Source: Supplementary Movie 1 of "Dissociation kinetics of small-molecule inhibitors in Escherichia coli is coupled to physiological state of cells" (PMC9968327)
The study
The authors use Hoechst 33342 (HCT), a small molecule that binds DNA and fluoresces only when bound, to follow binding and unbinding of an inhibitor in living Escherichia coli, and examine how this relates to cell growth and gene expression.

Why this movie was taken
It follows HCT, a gene-expression reporter and growth in the same single cells. The strain (NCM3722 background, NMK104) carries mCherry under the Ptet promoter with TetR made constitutively; anhydrotetracycline (aTc) induces mCherry. Cells were incubated with HCT for 1 h (10 µM in the methods and file list, 1 µM in the movie legend), then placed on a 1.5% agarose pad of fresh MOPS minimal medium with glucose, ammonium and 100 ng/mL aTc. Single panel: phase contrast in grey, red is mCherry expression, green is HCT accumulation (real emission is blue). 60x objective, 37 °C. 13 frames; the printed clock runs from 0 to 240 min, about 20 min per frame if evenly spaced. Scale bar 10 µm.

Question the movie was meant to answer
How do HCT signal, mCherry expression and growth compare in individual cells over time after HCT treatment?

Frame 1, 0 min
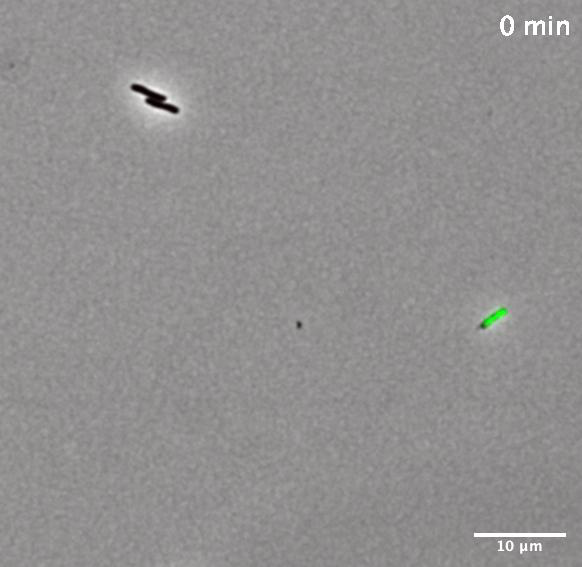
These *E. coli* differ sharply in how much HCT is bound to their DNA, although all had the same hour of exposure. One isolated cell has strong HCT signal along most of its length, sparing one pole, as expected for dye on the nucleoid, though bright display could blur its edges. The two touching rods, probably sisters, show none above the display threshold.

HCT crosses the envelope and binds the minor groove of AT-rich DNA, where it can obstruct transcription and replication. In other work, efflux pumps such as AcrAB-TolC export it, so bound HCT reflects a balance of entry, export, binding and release. Differences in pump activity or permeability could explain the contrast here, but a cell with a compromised membrane would also stain heavily.

The pad, described as fresh medium, supplies glucose, ammonium and aTc. The aTc should pull TetR off Ptet, so mCherry will report whether a cell can still transcribe and translate, while elongation and division report growth. No cell shows mCherry yet, which is uninformative because induction and fluorophore maturation take time. The paired rods are about 4 µm long, dense and intact; whether any cell is growing cannot be judged from one frame.

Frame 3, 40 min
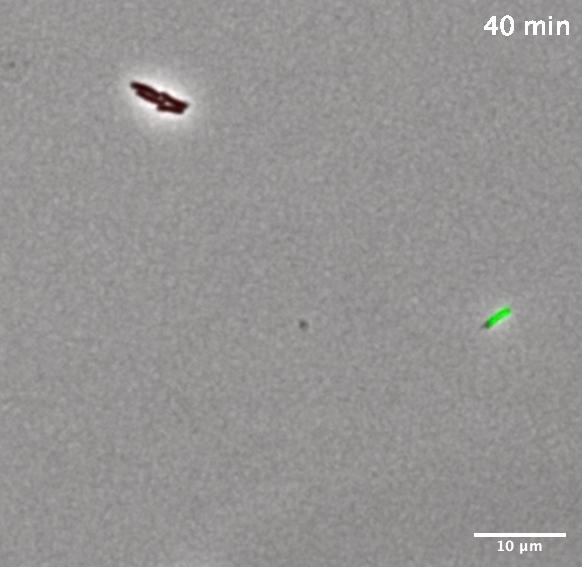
The two cells without detectable HCT are transcribing, translating and growing, while the HCT-loaded cell shows neither reporter output nor growth. In the pair, mCherry is faintly visible by 20 min and about half as bright again by 40 min, so aTc has relieved TetR repression and some mCherry has already matured. The signal fills the cell bodies, as expected for a soluble cytoplasmic protein. By 20 min the pair already looks like four rods of roughly 2.5 µm in two rows, so each founder has probably divided and the rows have slid alongside each other. Division this early suggests that both were close to dividing when placed on the pad, so it does not measure a full generation. Biomass does: the area covered by cells rises about 1.7-fold in 40 min, close to a 50 min doubling time with no obvious lag.

The isolated cell does not elongate and keeps its HCT signal undiminished on a pad described only as fresh medium, suggesting slow dye release, weak export or rebinding within the cell, though a near-saturated display could hide a small loss. Bound HCT may be blocking transcription and replication, but an already dead or leaky cell would look the same, and the bright HCT overlay could hide faint mCherry.

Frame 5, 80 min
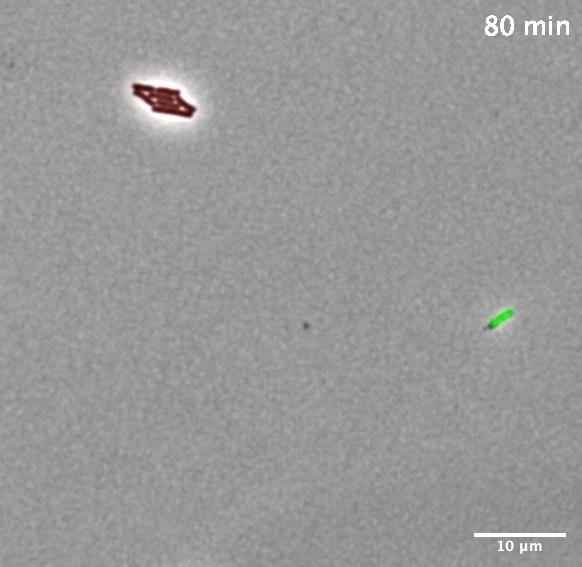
The descendants of the HCT-negative pair keep converting nutrients into biomass while accumulating mCherry. Between 40 and 80 min the microcolony broadens from about 2 to 3 µm as short rods line up side by side, and by 80 min it contains perhaps eight cells, although tight packing makes the count uncertain. The area they cover grows about 1.6-fold, a little less than one doubling. Daughters slide past one another instead of staying end to end, probably because growth against the agarose and neighbouring cells buckles the chain into a compact patch; in other work, firm adhesion at old poles makes elongating daughters push together and reposition in this way (PMC5856753). mCherry brightens by about 60% per unit area. Growth dilutes this stable protein, so a rise this steep while biomass grows 1.6-fold means total mCherry increases about 2.6-fold, with synthesis and maturation well ahead of dilution.

The HCT-loaded cell neither elongates nor divides, and shows no visible mCherry. Its HCT signal holds to 60 min, then falls by roughly a tenth by 80 min. Some dye may be leaving the DNA, but bleaching or a focus change could do the same. With no growth to dilute the dye, release and export would have to clear it, and the cell may be too inhibited, or already too damaged, to do so.

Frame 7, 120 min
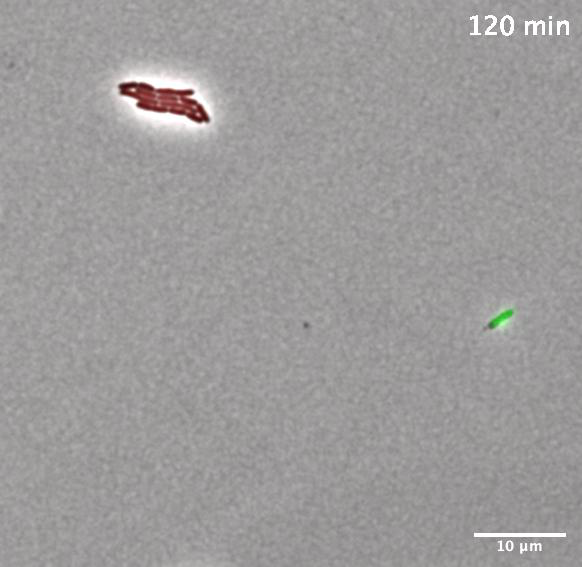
The HCT-negative lineage keeps growing by elongation and division, while the HCT-loaded cell begins to lose signal without recovering. The microcolony lengthens from about 7 to 10 µm, mostly along the shared axis of its rods. New constrictions and cell ends are clearer by 120 min than at 100 min, suggesting another round of division, perhaps to 10 to 14 cells. Rods at both ends bow and splay, probably because cells pushing lengthwise meet resistance from neighbours and agarose. mCherry rises slightly, so synthesis still at least matches dilution. It looks brightest in the crowded middle, where neighbours' light adds up, so this need not mean stronger expression there.

HCT fades modestly but progressively in the isolated cell, strengthening the earlier hint of decline. Release and export could free its DNA, but bleaching would dim the dye while leaving it bound. The cell still neither elongates nor shows mCherry, so any release has not yet restored visible activity.

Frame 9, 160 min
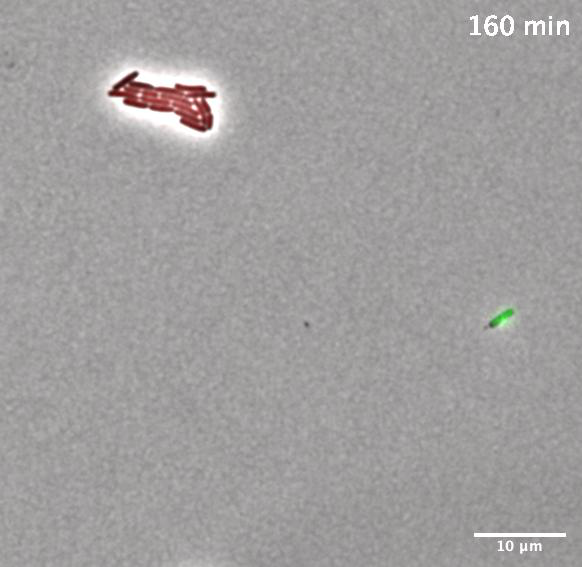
The HCT-negative lineage keeps growing and dividing, and now spreads sideways as well as along its axis. Between 120 and 160 min the microcolony lengthens only from about 10 to 12 µm, but it broadens as new rods fill its flanks, reaching perhaps 16 to 22 cells. At one end a rod pivots outward. At the other, a file of rods curls round, probably because elongation under confinement makes files of cells buckle.

mCherry still rises slightly overall, but the pivoting rod and its neighbour stay dimmer. Other edge cells are brighter, so lack of neighbours' light may not fully explain this. Heritable or random differences in expression could contribute, as could focus.

The HCT-loaded cell stays about 3.5 µm long while its signal becomes weaker and more uneven, consistent with dye release or bleaching. As the overlay thins, its body shows through dark, without evident mCherry, which makes a hidden strong reporter signal less likely. Lasting inhibition and cell death both remain possible.

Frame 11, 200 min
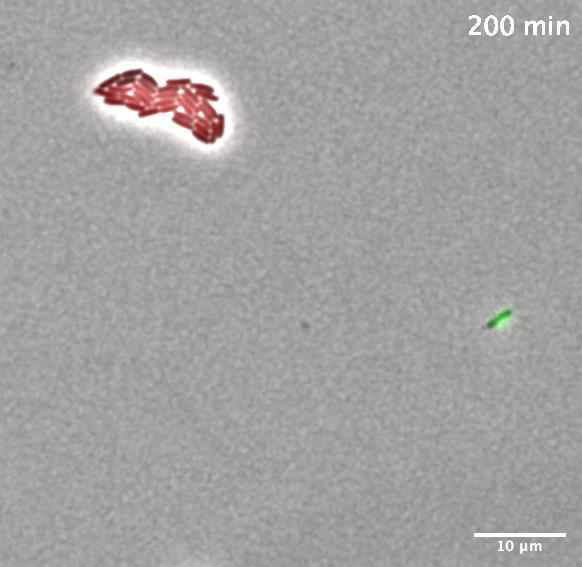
The HCT-negative lineage keeps growing, and its own expansion now folds the microcolony. Between 160 and 200 min it extends from about 12 to 15 µm, reaching perhaps 30 cells. Aligned rods break into angled blocks around a narrow waist, with small gaps between them, probably because elongating files compress and buckle. mCherry brightens again, so synthesis still outpaces dilution by growth.

The dim rod that pivoted outward is pressed back along the flank as the cells beside it multiply. A contiguous arc of several dim cells now lies there, probably its descendants and its neighbour's, with roughly two-thirds of the mCherry signal of other edge cells. This strengthens the case for inherited low mCherry, since daughters share the mother's cytoplasm, although edge position still contributes.

The HCT-loaded cell neither elongates nor shows mCherry. Its peak HCT signal drops by about a fifth, but its total falls only slightly and the signal spreads partly beside the cell body, so a focus or registration shift explains some of the apparent loss, alongside any release or bleaching. The body itself has become paler in phase contrast, including near the HCT-poor pole. That may mean the cell is losing dry mass, as a leaky or dying cell would, though focus could contribute. Signal loss still brings no visible recovery.

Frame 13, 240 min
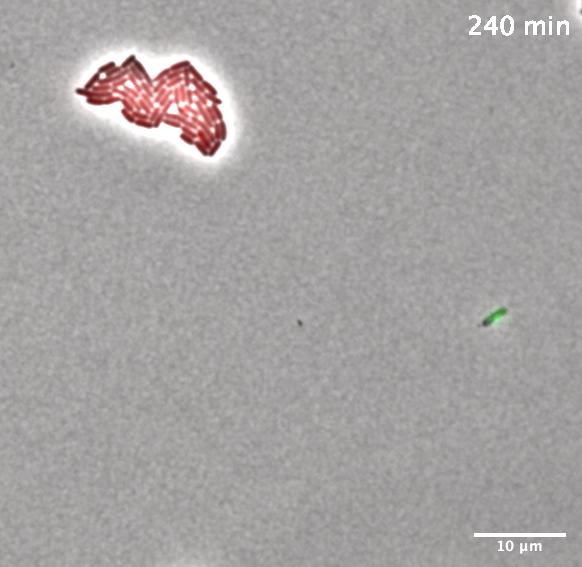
The HCT-negative lineage is still growing steadily at four hours, while the HCT-loaded cell ends the movie without visible recovery. The microcolony lengthens from about 15 to 17 µm and broadens from roughly 6 to 9 µm across that axis. Its files hinge into two chevrons around a deepening notch and gaps open inside, probably because elongating blocks rotate rather than slide. Perhaps 50 to 60 cells have come from two. The area they cover has grown about 17-fold, doubling roughly every 60 min on average; the cell count alone suggests faster growth because both founders probably divided almost at once. mCherry holds about steady, so synthesis keeps pace with dilution. The dim arc persists through further growth, favouring inherited low expression, though it still lies at the edge.

HCT falls by about 40% in the isolated cell, the steepest loss so far, and what remains is concentrated toward mid-cell. The pole that was poor in HCT from the start is now conspicuously free of it. Release, bleaching or an altered nucleoid could explain this. The cell body keeps getting paler in phase contrast, which fits loss of cell contents more readily than intact dormancy, but focus could contribute. Across the movie, high HCT accompanies absent growth and reporter output, but one loaded cell cannot establish cause or distinguish lasting inhibition from death.

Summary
*E. coli* balances HCT entry, export and DNA binding. Bound dye can obstruct transcription and replication, while aTc lifts TetR repression so that mCherry reports gene expression. After the same exposure, one isolated cell begins with strong HCT signal and two touching rods show none above the display threshold.

The HCT-negative pair starts growing without an obvious lag. By 20 min mCherry is faint and each rod has probably divided. The lineage reaches perhaps 10 to 14 cells at 120 min, 30 at 200 min and 50 to 60 at 240 min. The area it covers grows about 17-fold, doubling every 60 min on average, somewhat faster at first. mCherry rises steeply over the first 80 min, more slowly until about 200 min, and then roughly holds, so synthesis at least balances dilution by growth. Elongating files probably buckle under confinement, folding the microcolony into chevrons.

The HCT-loaded cell never elongates, stays near 3.5 µm and shows no evident mCherry. Its displayed signal holds for about 60 min, though near-saturation could hide an early loss, then falls to roughly a third by 240 min through release, bleaching, focus or a combination, without visible recovery. Its body also becomes paler in phase contrast.

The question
The movie answers partly. High HCT accompanies no growth and no detectable mCherry, whereas undetectable HCT accompanies both. At 0 min the cells already differ in HCT; by 20 min the HCT-negative lineage has mCherry and probably four cells, and the contrast lasts to 240 min. The 120 and 240 min frames show HCT falling in the loaded cell without growth or reporter output returning.

This is an association from one loaded cell and one probable sister pair. It cannot show that HCT caused the arrest, because a dead or leaky cell would also stain strongly, and the paling body adds to that concern. Nor does it show whether dye release permits recovery. "HCT-negative" means only below display: in the paper's rifampicin movie, a very bright cell sets the scale and ordinary cells' HCT appears only when contrast is raised.

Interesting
First, the two touching rods share the HCT-negative state. If they are sisters, they may have inherited high efflux or low permeability; loss of AcrB function raises Hoechst accumulation in the related *Salmonella* (PMC5516257). Confidence is low with one pair. Tracking lineages during HCT exposure with an AcrB reporter, and repeating in a *tolC* deletion, would test this.

Second, a contiguous arc of cells along one flank has dimmer mCherry at 200 min, and dim cells persist there at 240 min, below most other edge cells. Inherited low expression could explain it, but edge cells also receive less light from neighbours. Confidence is fairly high that they are dimmer and low on the cause. A second constitutive fluorescent protein, with lineage tracking and correction for scattered light, would separate these.

Third, the loaded cell may be an exceptional one. In the paper's rifampicin and chloramphenicol movies, the ordinary cells shown lose visible HCT within about 40 min on dye-free pads, while one very bright cell keeps some beyond 70 min. Here HCT also persists, retreats toward mid-cell and fades as the body pales, whereas the non-growing cells in the netropsin and berenil movies stay dark. Death with leakage is therefore a serious alternative to reversible inhibition. Confidence is low, since exposure, drug treatment, display scaling and focus differ. Varying the exposure frequency would measure bleaching, while a labelled nucleoid protein and a membrane-integrity dye would test nucleoid change and death.

